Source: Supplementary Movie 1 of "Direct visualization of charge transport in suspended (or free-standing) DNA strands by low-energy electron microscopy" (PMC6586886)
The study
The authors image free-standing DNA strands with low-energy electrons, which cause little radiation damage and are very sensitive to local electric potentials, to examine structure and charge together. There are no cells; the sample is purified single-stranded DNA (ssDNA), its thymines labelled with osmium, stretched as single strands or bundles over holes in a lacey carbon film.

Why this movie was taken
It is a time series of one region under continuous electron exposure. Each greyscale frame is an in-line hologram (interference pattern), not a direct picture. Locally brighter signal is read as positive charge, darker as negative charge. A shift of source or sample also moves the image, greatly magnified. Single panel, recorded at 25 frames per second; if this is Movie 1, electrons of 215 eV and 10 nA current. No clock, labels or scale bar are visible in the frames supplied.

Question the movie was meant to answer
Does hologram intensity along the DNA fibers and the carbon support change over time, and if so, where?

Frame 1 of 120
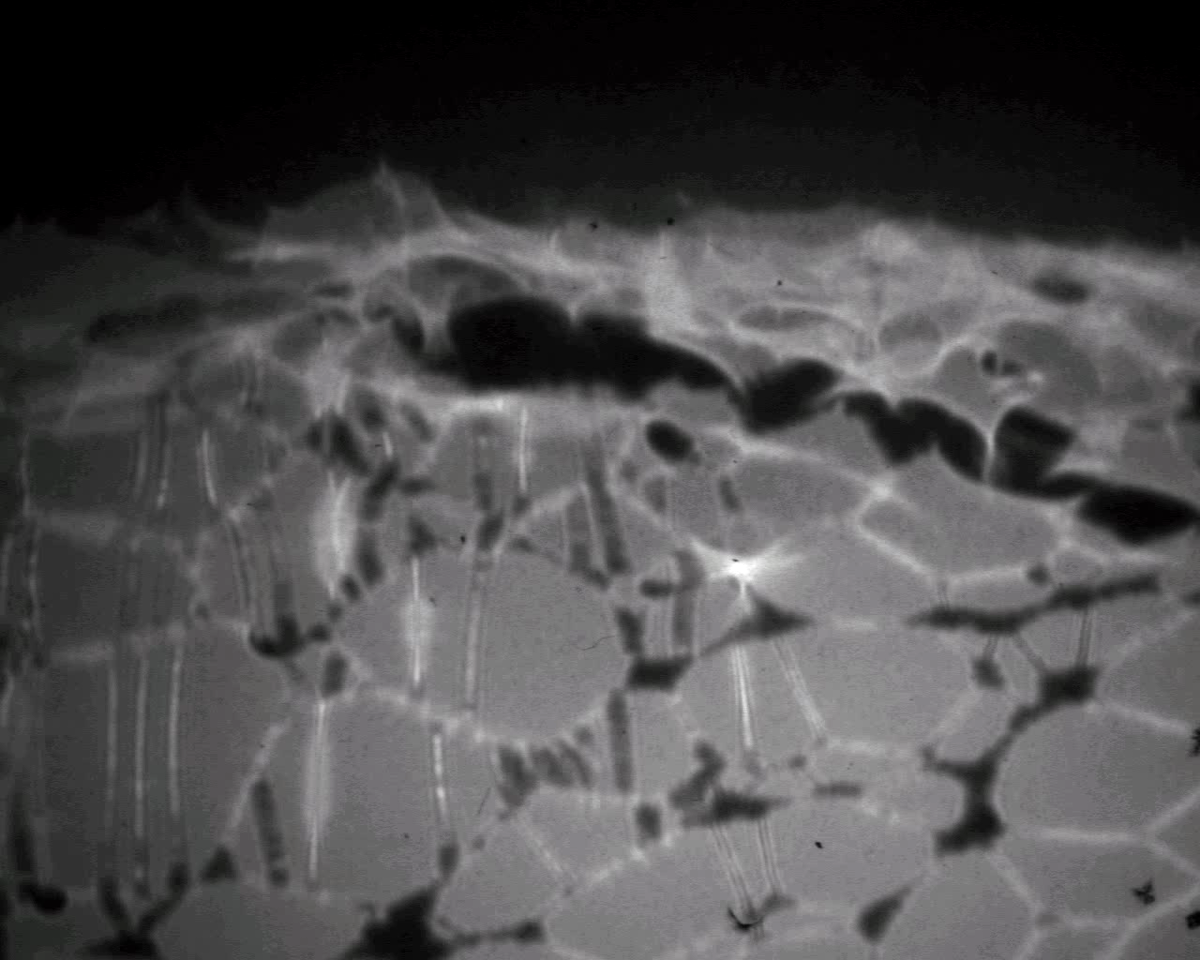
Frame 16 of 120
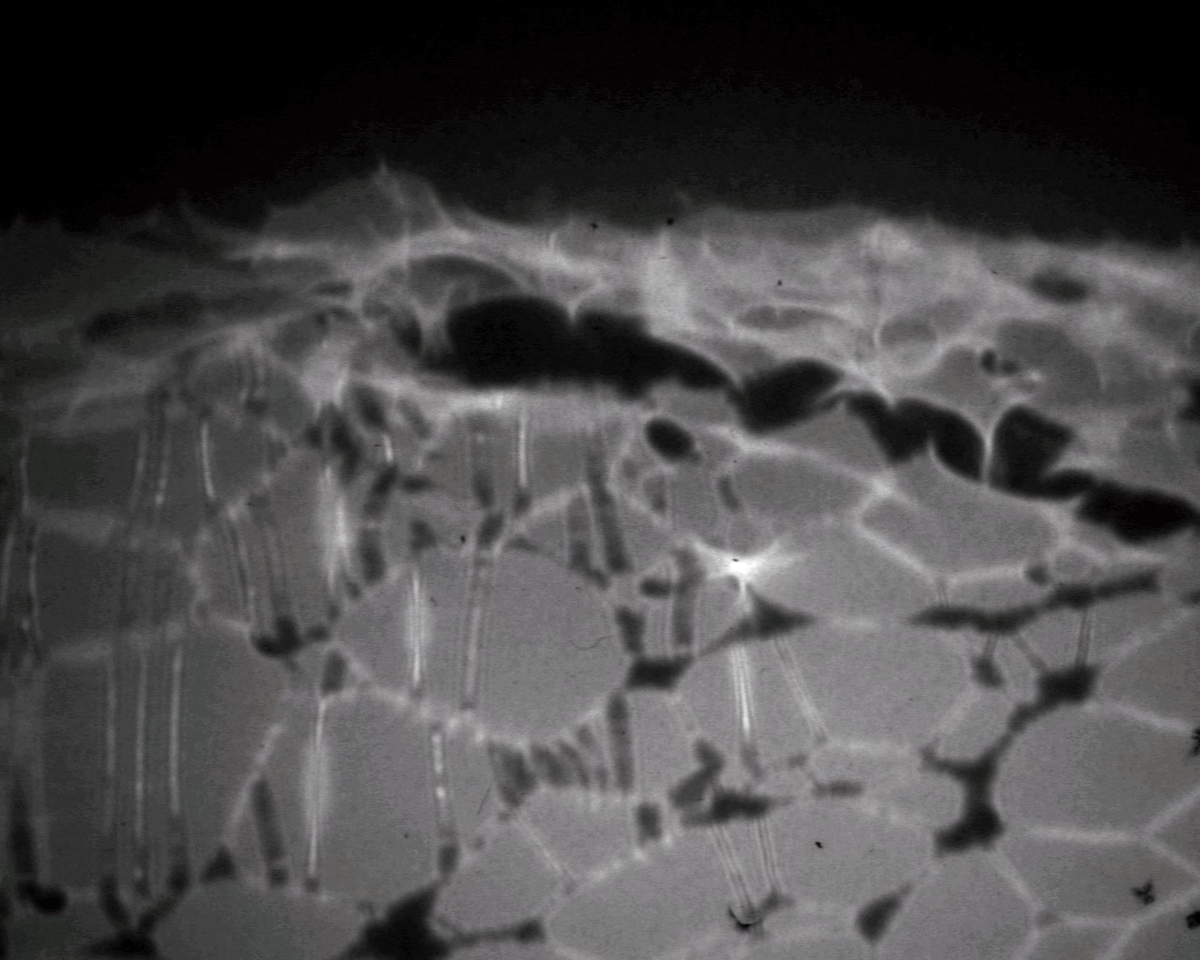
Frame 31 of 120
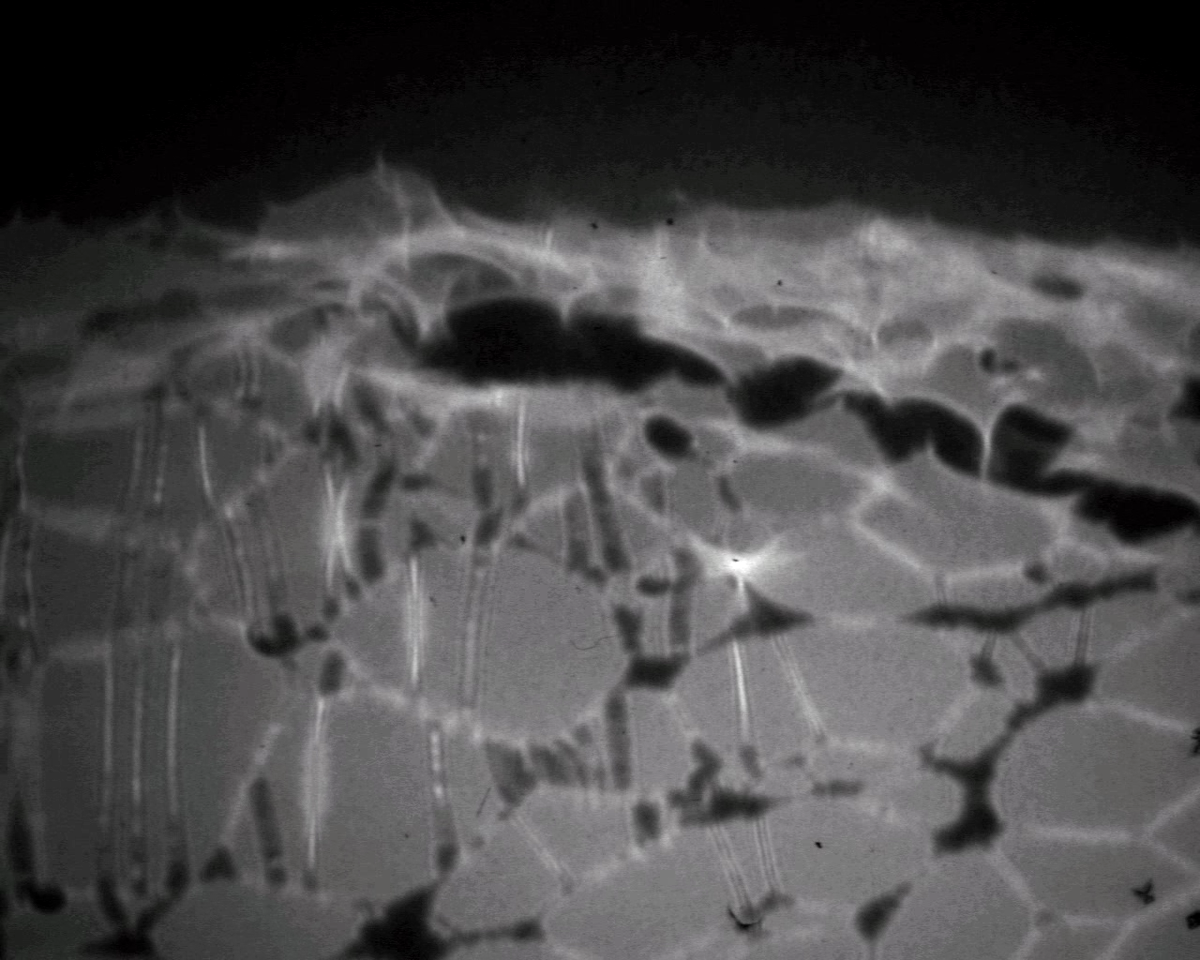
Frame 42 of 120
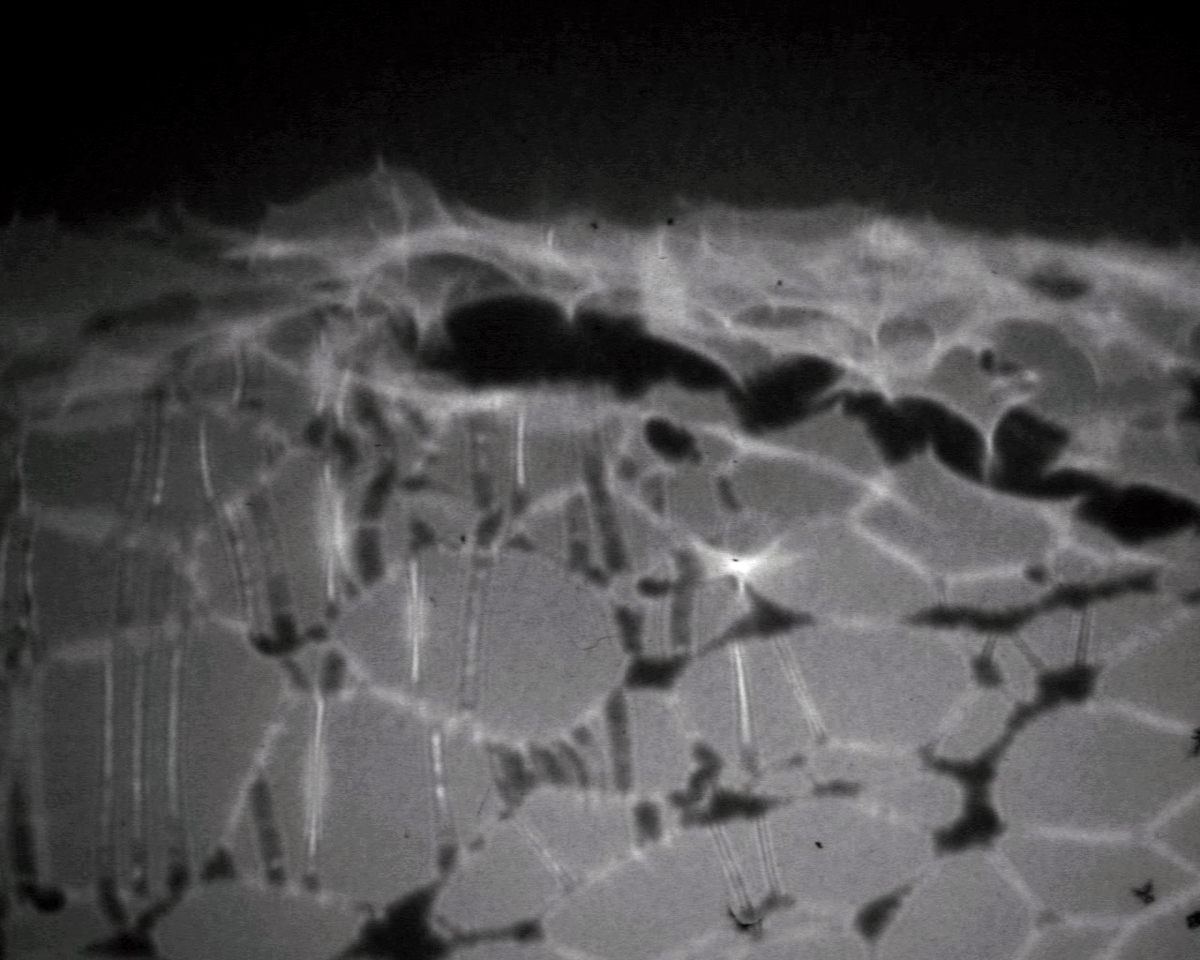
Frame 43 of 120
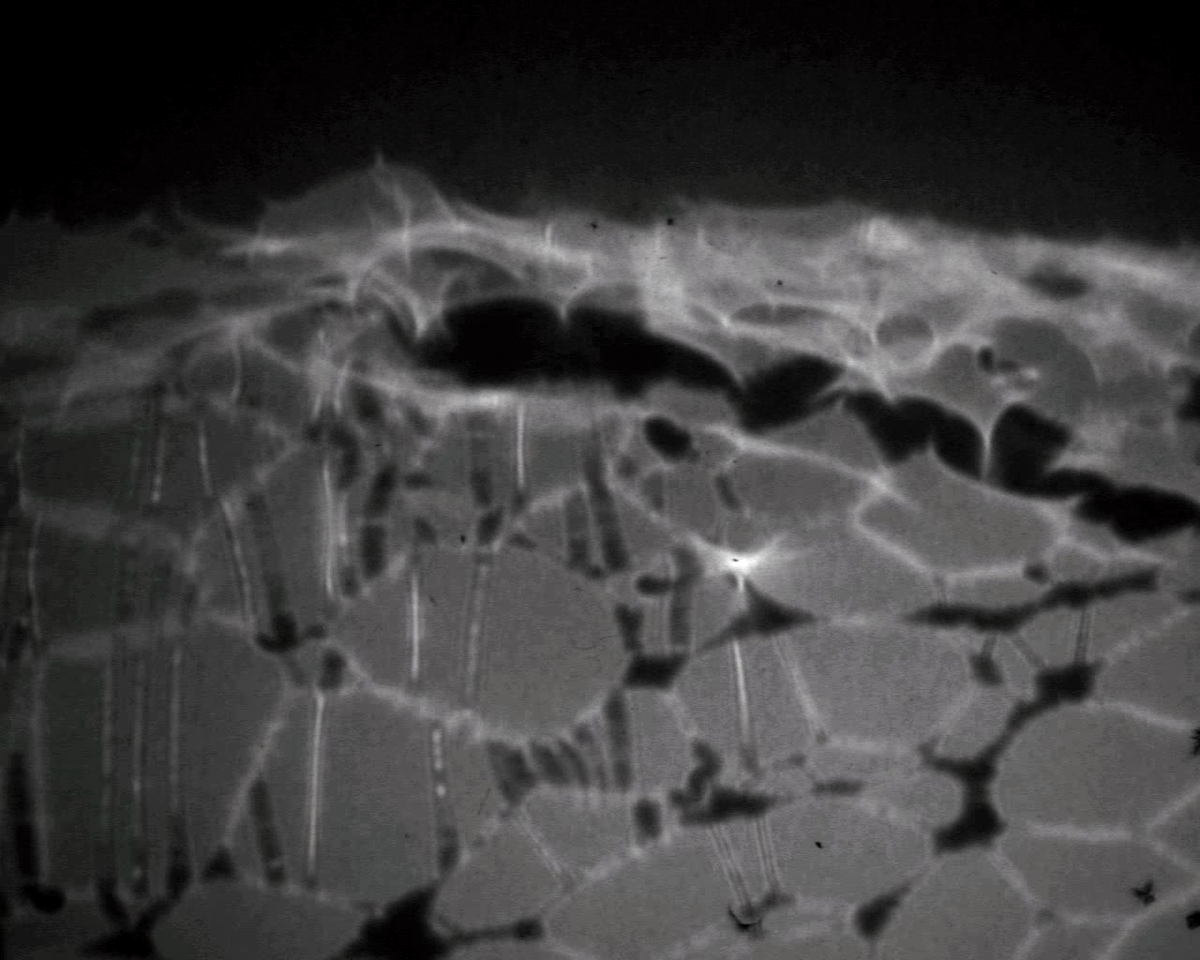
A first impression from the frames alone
The glow appears brightest at its core with fine parallel lines, so it may be an electron-biprism overlap zone and not only vibration blur. Frames: the haze is wide at mid-span, tapers to the ends, usually looks brightest along the centre, and in several frames seems to contain fine lines parallel to the strand. Knowledge: a strand swinging steadily at one amplitude spends most time at its turning points, which should brighten the envelope edges. A positively charged thin fiber bends electrons inward from both sides, giving a bright overlap zone with parallel interference fringes whose width grows with charge. Inference: the spindle could map the charge along the strand, greatest far from the anchors, and its collapse could be discharge. This challenges the notes' preference for motion, though irregular thermal motion could also give a bright centre.

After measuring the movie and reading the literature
DNA strand's spindle glow: rapid sway or flickering charge
On two of three hazy DNA strands, the spindle-shaped glow holds roughly the same extra light as the thin bright line that replaces it, which argues against a steady extra charge that later drains away and fits a line swept rapidly sideways, although fast flickering of charge is not ruled out.

DNA strands stretched across holes are imaged by interference in a slow electron beam. Positive charge bends passing electrons inward and brightens a strand. In frames 1-42, three strands carry a haze; two (A and B) can be measured cleanly. The first reader proposed a biprism overlap zone whose width maps charge and whose collapse is discharge.

The limits come first. No frame shows a displaced sharp strand, so motion is inferred. A model of charge flickering within a frame fits the spindle as well as free displacement does. The third strand does not conserve its excess brightness (0.68-0.73), though its surroundings are crowded, and the unhazed strand at x~740 lost most of its excess. Everything rests on one event in one movie.

The haze is real. Its fine parallel lines stand ten times above background in A; B's control failed. The core is not brightest at mid-span in either strand: A has two crests and B three. The collapse is nearly shared: frames 42-46 give 25, 10, 21, 21, 7 px in A and 21, 8, 6, 14, 7 px in B, while the strand at x=105 stays near 8 px. Open-hole brightness falls over the same frames, but brightness does not predict A's width earlier.

In simulation, a steadily charged fibre's summed excess equals its overlap width, so a spindle four times wider should carry several times the excess. Before-to-after ratios are 0.87-1.20 in A and 1.00-1.25 in B across assumed display settings. Contrast rose on three unhazed strands; correcting for that gives roughly 1.1-1.9, still below the change in width. Constant charge plus blur fits both states better (0.093, 0.078) than changing steady charge (0.176, 0.151), although simple motion laws leave the crests unexplained.

Steady charge followed by discharge is therefore unlikely (about 8%). Fast sideways displacement of a bright strand is favoured at about 60%, and flickering charge is the live rival at about 25%. The narrow line fits a modest biprism, so charge is present; spindle width is not shown to measure it.

The paper already gives the biprism reading for strand A and elsewhere mentions motion blur. Its figures show sharp and hazy states 600 ms apart, but I found no measurement of width, total excess or collapse. Vibration widening of nanowires and DNA bundle resonators are known. What is left as new is a measurement on two strands. Raw linear frames, shorter exposures or an energy series would decide.

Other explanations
1. Charge flickering faster than a frame, a mixture of biprism widths (about 25%). It fits the spindle as well as free displacement does: 0.024-0.026 in A, 0.011-0.020 in B. At gamma 1-1.5 it needs 29-41% of the time at negative charge, and a mean charge that happens to match the quiet state (at gamma 1.5, 6.4 against 5.8 and 5.3 against 5.4, in model units). At gamma 2.2 it needs little negative charge (6-9%) but a higher mean. Not excluded.
2. Static biprism whose width maps charge, with collapse as discharge, the first reader's form (about 8%). For: real parallel lines; simulation can give two or three crests, even a central dip; fringe shoulders moving from ±8 to ±6 px as the haze widens have the right sense, though they are distorted by the central peak; contrast correction allows some extra charge. Against: simulated excess equals overlap width, so a 3.5-4 fold change is expected; the fits are worse at every gamma tried; A's crest spacing stays 11-12 px while width goes 31 to 37 px.
3. Apparent shift of the line by fluctuating charge nearby, the paper's 'bending' (about 5%). It would also conserve excess; the strand 55 px from B keeps its fringes.
4. Whole-image shake, defocus or compression (about 2%).
Trigger: A and B, in different holes, collapse over the frames when open-hole brightness falls 121, 94, 100, 92, 67. This suggests a shared beam-linked cause, which is untested: within frames 1-42 width does not follow brightness in A (r=0.00; B 0.39), and brightening in frames 114-120 did not bring the haze back in A or B.

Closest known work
Nearest: PMC6586886 (opened, source): the same strands, already read as biprism and positive charge, with motion blur named separately. Left as new: only the before/after measurement of width against total excess on two strands, and the comparison of models.
PMC13726101 (opened in passages): vibrating Bi2Te3 nanowires in SEM, profile widened by thermal or charging-driven motion, measured profile treated as static profile convolved with displacement. Same analysis idea; cantilevers, other material and microscope.
PMC6461617 (opened in passages): suspended DNA bundles are flexural resonators by laser vibrometry; 10-15 µm long, no biprism question.
PMC7412140 (opened in passages): biprism as artefact and vibration as a resolution limit in low-energy holography; no spindle.
Other hits seen as titles and openings only.

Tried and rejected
A comb of strand positions about 6 px apart appeared in deconvolution, but the solver makes a similar weak comb from a smooth test case; not claimed. A first-mode sine fit along the strand was poorly constrained. I expected a biprism centre always to be bright; simulation showed a central dip is possible, so A's dip is not used against charge. The flicker model was run to exclude that rival and did not. The third strand was measured to extend the conservation claim and did not support it (0.68-0.73), so the claim is limited to A and B. Unhazed strands were used to correct contrast and disagreed with each other (0.63-0.93, and x~740 over 10). Width against brightness gave no consistent correlation. Gamma and black level are unknown; ranges used.

